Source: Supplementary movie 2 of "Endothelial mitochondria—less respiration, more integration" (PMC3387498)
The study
The authors review what mitochondria do in the cells lining blood vessels, including calcium handling, redox signalling and cell death, and add some live imaging of their own.

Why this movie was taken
It accompanies a figure on mitochondrial movement at different calcium levels. Cultured endothelial cells (probably the human umbilical vein line EA.hy926; the text does not name the line for this movie) express mtDsRed, a fluorescent marker of mitochondria, shown here in white on black. In the figure's experiments, cells were made permeable to calcium with 10 µM ionomycin in calcium-free buffer with 5 mM EGTA for 3 min, then imaged by confocal microscopy (one image per second) at free calcium clamped to 100, 300, 500 or 1000 nM for 3 min. Single panel. The label at lower left gives the calcium concentration: 0 µM in the first frame, 1.0 µM in the last; whether intermediate steps are included is unsure. The printed clock runs from 00:00:00 to 00:09:44, probably h:min:s. Scale bar 5 µm.

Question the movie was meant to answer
Does the movement of mitochondria depend on the free calcium concentration in the cell, and if so, how?

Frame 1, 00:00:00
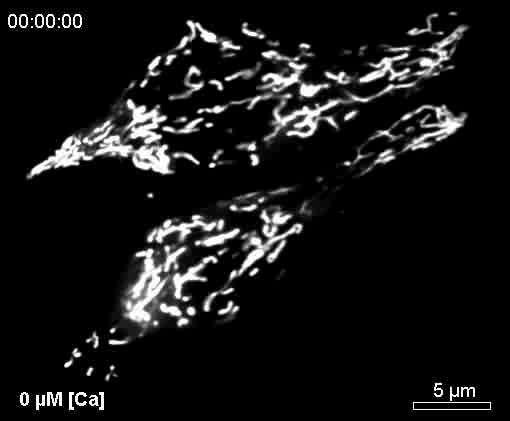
Two neighbouring endothelial cells, probably, are holding their mitochondria in a partly connected, drawn-out network. mtDsRed shows tubules, short rods and a few branched pieces, packed densely into one tapering end of the upper cell and running along the narrow arm that seems to belong to the lower one. Many lie parallel to the cells' long axes, as expected if they follow microtubules, although these are not labelled.

In other cells, kinesin and dynein carry mitochondria along such tracks, coupled through TRAK adaptors to Miro on the outer membrane. Miro has calcium-binding EF hands, and raised cytosolic calcium halts transport in neurons and several other cell types. That could park mitochondria where calcium is high, placing ATP supply and calcium buffering where they are needed. Ionomycin bypasses the cell's own calcium control, so the experiment asks whether calcium itself sets mitochondrial movement here.

At nominally zero calcium, the mitochondria are mostly slender and elongated, with scattered short pieces near one end of the lower cell. They show no general swelling or fragmentation, so the network looks structurally sound. Motility cannot be judged from one frame; if the Miro brake operates here, transport should be free now and slow as calcium rises.

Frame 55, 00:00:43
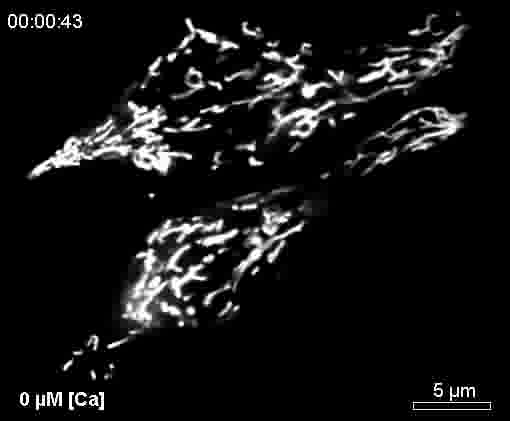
At nominally zero calcium the mitochondria are moving, but mostly locally. Over 43 s most keep their places while bending, sliding or changing shape, generally by about a micrometre or less, and I see no clear long-distance run. The most directed event is at the edge of the upper cell's coiled central cluster. From about 00:19 a looped mitochondrion there sends out a thin side branch, which is nearly 1 µm long by 00:30. By 00:34 the branch lies apart from its parent as a short separate piece, and by 00:43 it is lengthening away from the cluster. Motor pulling followed by fission would give this sequence, but movement through the focal plane could mimic the break, and a matrix marker alone cannot decide.

Elsewhere in the upper cell, a hooked mitochondrion curls into a near ring, and a curved one beside the dense cluster at the tapering end straightens. In the lower cell, the small pieces near its tapering end shift and reorient, and a rod there lengthens toward the cell body.

Neither cell's network fragments or collapses; some apparent breaks are compression blur. This mixture of anchored and restless mitochondria is the low-calcium baseline.

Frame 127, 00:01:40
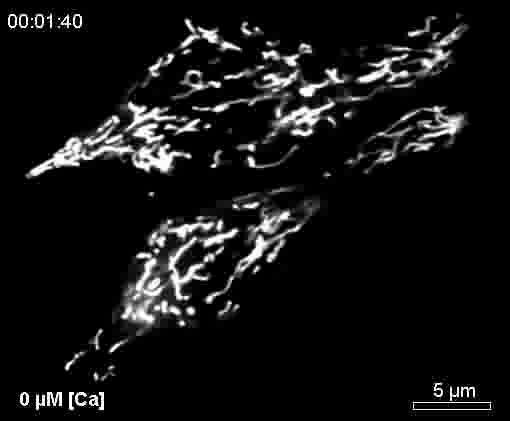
At nominally zero calcium, the short piece that left the upper cell's central cluster now makes a sustained, directed extension, more than the local jostling seen elsewhere. It draws out into a thin curved tubule. Its rear end stays almost fixed below the cluster while its tip advances about 4 µm between 00:40 and 01:36, near 0.07 µm/s, reaching a small mitochondrion at about 01:17 and passing it by over 1 µm. The overshooting strand then disappears within about 4 s, so by 01:40 the tip ends at the small mitochondrion again.

An anchored rear and a steadily moving tip suggest motor pulling on the outer membrane, as when kinesin-1 draws out tubules along microtubules in other cells. The return, several times faster than the advance, fits motors letting go of a membrane under tension. Contact could allow fusion, but a single matrix marker cannot show whether contents mix.

In the lower cell, the pieces at the tapering end reorient late. In its body a rod lengthens, and by about 01:23 its end meets a branched mitochondrion, so the two look like one strand. Transport machinery is therefore probably working before calcium rises.

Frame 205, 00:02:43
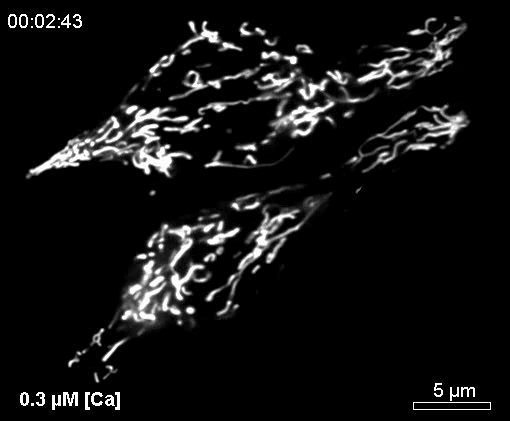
At nominal 0.3 µM calcium, labelled from 01:59, at least one mitochondrion in the upper cell still makes directed movements, so this step does not stop transport outright. The tubule below the central cluster first parts from the small mitochondrion and shortens and thickens between about 01:47 and 01:59, before the label changes, so the step did not cause that retraction. It re-extends from about 02:03 in the same direction as before. Its tip passes the small mitochondrion and meets the next short one at about 02:32, covering roughly 3 µm in 30 s, near 0.1 µm/s and no slower than at zero calcium. The opposite end stays nearly fixed but thins and dims, as if a fixed volume of matrix were being drawn out. Motors probably pull the tip along a microtubule, with retraction when they detach. The strand now looks joined to its neighbour, but fusion is unproven.

In the lower cell, a second strand grows from the long bundle and reaches a hooked piece by about 02:35, while a branch curls. In a heart cell line, half-maximal inhibition of Miro-driven movement needs roughly 0.4 µM calcium (PMC2670979), so partial slowing would be plausible here. Across both cells, local shifts are still close to the zero-calcium level over this first minute.

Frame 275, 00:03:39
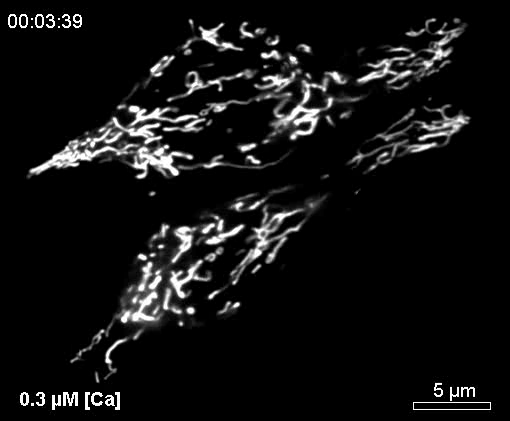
At nominal 0.3 µM calcium, mitochondria in both cells keep moving and remodelling, so roughly a minute more at this level has not locked them in place. The long tubule in the upper cell goes on extending in its original direction. A thin strand emerges beyond the short mitochondrion it had met and advances about 2 µm in 40 s, near 0.05 µm/s, touching the dense cluster by about 03:23, while the end near the central cluster, where the tubule began, stays nearly fixed. The strand may be the tubule's own tip sliding past, or the short mitochondrion being drawn out in turn; their overlap hides which. Either way, the pull keeps one polarity, as expected of motors on one microtubule track.

In the lower cell, the strand to the hooked piece parts between 02:50 and 02:58, leaving the piece near its old place. Fission or withdrawal of a transient tubule could explain this. The long strand in the cell body also separates, by 03:04. A curled branch opens, and late on a rod near the tapering end bends and lengthens toward the pieces beyond it.

Between the upper cell's two clusters, mitochondria have lengthened into parallel tubules, with total visible length up about a third since the start. Local shifts over both cells now look somewhat rarer than at zero calcium, which hints at partial slowing.

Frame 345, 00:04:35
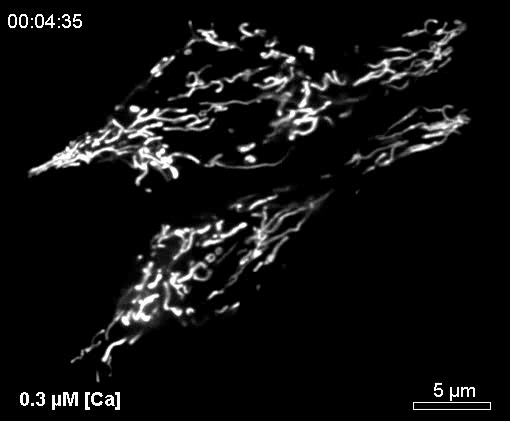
At nominal 0.3 µM calcium, mitochondria still extend, retract and curl, so more than two minutes at this level has not produced a general arrest. The long tubule's contact with the dense cluster is lost by 03:48: its thin leading strand disappears and by 03:52 that end lies about 1.5 µm back, beside the short mitochondrion it had passed, while the end near the central cluster stays nearly fixed. Motor detachment followed by elastic recoil could explain such a quick retraction; fission of the thin strand is also possible. The tubule then makes only small shifts, leaving a narrow gap to a bending cluster mitochondrion.

In the lower cell, the branch that had opened progressively curls into a near ring about 1 µm across, and a longer mitochondrion near the tapering end shortens and loses its visible hook. In its narrow arm, a strand appears to link a rod to one beyond, though focus could contribute. A rod in the upper cell folds into a tighter zigzag, probably under opposing forces or compression. These changes remain local, with no clear long-distance run.

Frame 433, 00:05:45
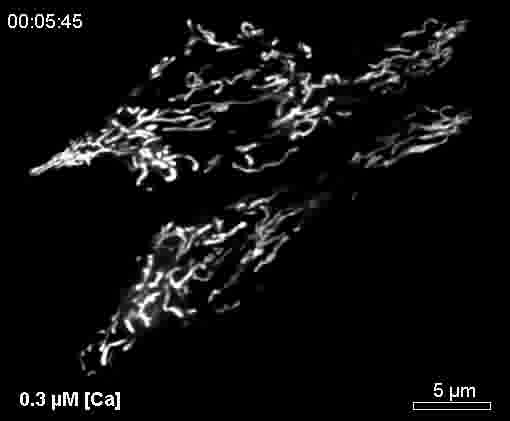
At nominal 0.3 µM calcium, mitochondria still slide and change shape after more than three minutes, so this level has not arrested them. In the upper cell, the long tubule parts from a short piece at its leading end between 05:14 and 05:20. That piece stays behind while the tubule's new end withdraws, opening a gap of about 1 µm by 05:45. The end near the central cluster hardly moves, so the tubule shortens and thickens, as expected when tension is released. The piece lies where the short mitochondrion met at 02:32 had been, so two touching mitochondria sliding apart is at least as likely as fission by Drp1; mtDsRed cannot tell these apart.

A neighbouring cluster mitochondrion bends away into a hook by 04:57, and two small bodies above the tubule reorient, the lower one drawing out into a rod. In the lower cell, the thin outermost strand at the tapering end pulls inward and curls, and the arm's linking strand parts by 05:28. The beaded look at 05:45 is compression, not general fragmentation.

In the last minute, local shifts over both cells are roughly half as common as at zero calcium, while shapes change about as much. That fits partial slowing of transport at 0.3 µM, although elapsed time and fading signal are not excluded.

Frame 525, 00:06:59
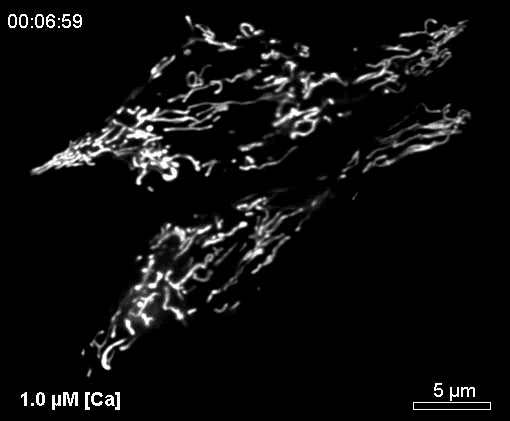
Raising calcium to a nominal 1.0 µM, labelled from about 06:00, brings mitochondrial movement close to a halt in both cells. Just before the step, at about 05:54, the upturned end of the long tubule releases a thin curved strand. Remodelling then continues for a while: that strand shrinks to a dot by 06:33, and at the lower cell's tapering end a thick rod becomes a smooth hook by about 06:24, while the fine outer strand breaks up or retracts into short pieces.

The slowdown is gradual. It becomes clear at about 06:20-06:25, is half complete by about 06:30, and levels off near 06:50, when almost no part of either network still shifts, including the tubule that had been so active at 0.3 µM. Only small movements persist, such as curling at the end of the narrow arm. Both cells slow together, within a few seconds of each other. Calcium binding to Miro's EF hands, disengaging or blocking motors, could act on this time scale, allowing for calcium entering the cells. Microtubule loss or falling ATP could also stop transport.

The networks remain largely elongated, but a bright round body appears in the upper cell and short pieces in the lower one, possibly early calcium-driven rounding or fission.

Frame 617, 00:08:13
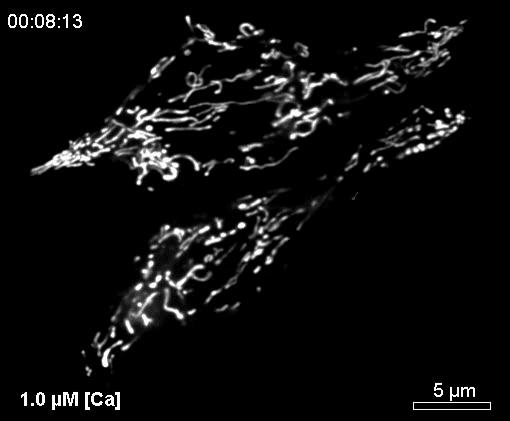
At nominal 1.0 µM calcium, mitochondria stay almost stationary, but those in the lower cell now break up where they lie. Through about 07:47 both networks nearly superimpose, with slight beading in the lower cell. The narrow arm starts to change by 08:00, and by 08:13 its smooth strands are rows of bright beads. Tubules in the body follow, and the thick hook at the tapering end is shortened and segmented.

The beads line up along the former tubules, so this is a change in membrane shape, not transport. Calcium overload probably drives it, through matrix swelling and pearling or Drp1-driven fission; thin membrane links empty of mtDsRed could still join the beads.

The upper cell remains mostly tubular, with possible breakup only at its far end, perhaps because the cells differ in calcium load or buffering. The arm's shared response supports assigning it to the lower cell. Arrest preceded extensive beading, so fragmentation did not cause it.

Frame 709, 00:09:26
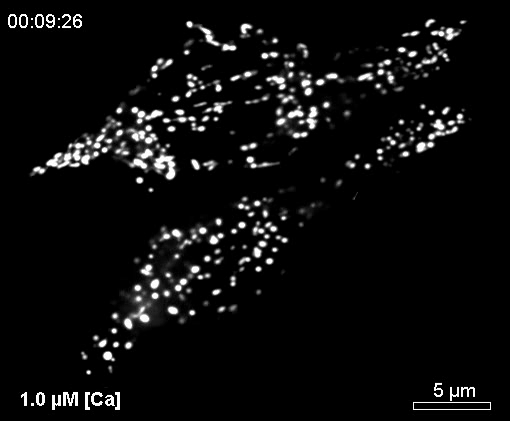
At nominal 1.0 µM calcium, fragmentation spreads through both cells, and most tubules become separate-looking round bodies. The lower cell leads: its arm is half converted by about 08:12 and its body by about 08:28, and it is mostly spheres, roughly 0.4 µm across, by 08:49. The thick hook at its tapering end contracts into one ball. The upper cell follows some 15-30 s later, beading first at its far end, with the central cluster starting last; all these parts are about half converted by 08:41-08:44 and largely beads by about 09:00. By 09:26 only a few short rods and a partly drawn-out tubule remain. Its earlier resistance was therefore a short delay, consistent with slower calcium loading or better buffering.

The spheres barely drift once formed, so transport stays arrested and the fragments are probably still tethered. Matrix swelling, perhaps through permeability transition, combined with Drp1 constriction could produce this rounding. A Miro1-mediated shape change that needs no Drp1, described in other cells after calcium rises (PMC6798875), is another candidate, and light damage may contribute. The bodies keep bright mtDsRed, arguing against widespread inner-membrane rupture; the marker cannot show whether they still hold membrane potential.

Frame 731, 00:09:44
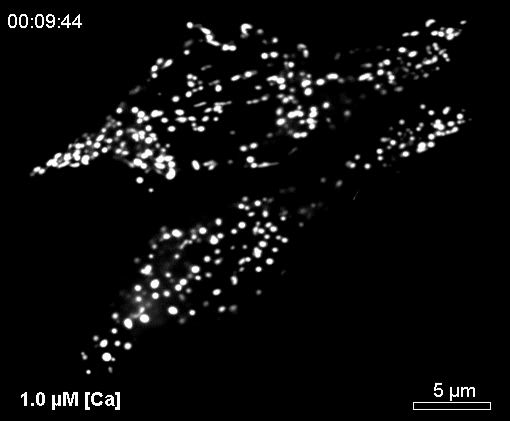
At nominal 1.0 µM calcium, the mitochondria of both cells have settled into an arrested, fragmented state. Over these last 18 s the beads and surviving short rods of both cells superimpose almost exactly, with a typical shift of only about 0.01-0.02 µm. In the lower cell a few spheres shift by about 0.1-0.2 µm, and two neighbouring pairs close up into single-looking bodies, more likely through jostling than fusion. Free bodies this small would probably wander further, so cytoskeleton, ER contacts or crowding presumably hold them. Fragmentation has paused rather than finished in the upper cell, where some rods remain.

Across the movie, directed tubule movement continued at 0 and 0.3 µM, with local shifts becoming rarer at 0.3 µM, and then fell away over about 50 s after the step to 1.0 µM, before extensive beading. That supports a graded calcium brake, consistent with Miro. Calcium was not lowered again, so reversibility is untested, and elapsed time or light damage could contribute, especially to the fragmentation.

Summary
Mitochondria in two neighbouring endothelial cells form drawn-out networks that motors probably pull along microtubules (neither is labelled). At nominally zero calcium, most mitochondria keep their places but bend and reshape. In the upper cell a short piece parts from a looped mitochondrion by 00:34 and draws out into a tubule whose tip advances about 4 µm at near 0.07 µm/s. At 0.3 µM (01:59 to about 06:00), this tubule re-extends in the same direction at near 0.1 µm/s, reaches the dense cluster by about 03:23, then retracts and parts from a short piece, while other mitochondria lengthen, curl and link. Calcium steps to 1.0 µM at about 06:00, and movement is halved by about 06:30 and nearly gone by 06:50. Calcium binding to Miro, which in other cells halts motors, could explain this. The stalled networks stay mostly tubular until about 08:00. The lower cell then beads and is mostly spheres by 08:49; the upper cell follows, largely fragmented by about 09:00. At 09:44 the fragments sit nearly still along the former tubules.

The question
The movie answers partly. Mitochondrial movement appears to fall as calcium rises. At 0 µM about 9% of small mitochondrial regions shift by at least 0.13 µm within 14 s; this stays near 8% in the first minute at 0.3 µM, drops to about 4% in the last minute, and is below 1% from 06:50 at 1.0 µM. Near-superimposable networks from 06:50 to about 07:47 show the arrest best, because mitochondria are stalled but still mostly tubular. The full brake therefore acts between 0.3 and 1.0 µM, which fits the roughly 0.4 µM half-inhibition in a heart cell line and about 1 µM for separating Miro1 from kinesin (PMC2670979). The slowing at 0.3 µM is gradual, so time or fading signal could explain it. Two cells, rising calcium only, no washout and no constant-calcium control leave time, light damage and energy failure as alternatives. Miro's role is untested.

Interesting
Arrest is complete more than a minute before extensive beading. Calcium may stop transport first, then fragment mitochondria through a slower process such as matrix overload, Drp1 constriction, or a Drp1-independent shape change through Miro1 itself, as reported in other cells (PMC6798875). I am confident of the order, not the mechanism. Testing calcium-insensitive Miro, uniporter (MCU) knockdown and Drp1 inhibition separately could split them.

Fragmentation begins in the lower cell's narrow arm, and the upper cell follows 15-30 s later, starting at its far end beside that arm. Thin regions may load calcium faster, their mitochondria may be more fragile, or the bath may differ locally. The timing is clear, the cause a guess. Imaging cytosolic and matrix calcium together would test it.

One tubule starts as a side branch of a looped mitochondrion, then advances and recoils repeatedly from one end while the other stays anchored. Each recoil is quick and thickens the tubule, as if motors let go of an elastic membrane. When it parts from a short piece (05:14-05:20), that piece lies where a separate mitochondrion had been, so the parting may be loss of contact rather than fission. I am fairly sure of the movement, unsure of fusion or fission. Labelled microtubules, ER and Drp1, plus a photoactivatable matrix marker to test continuity, would help.

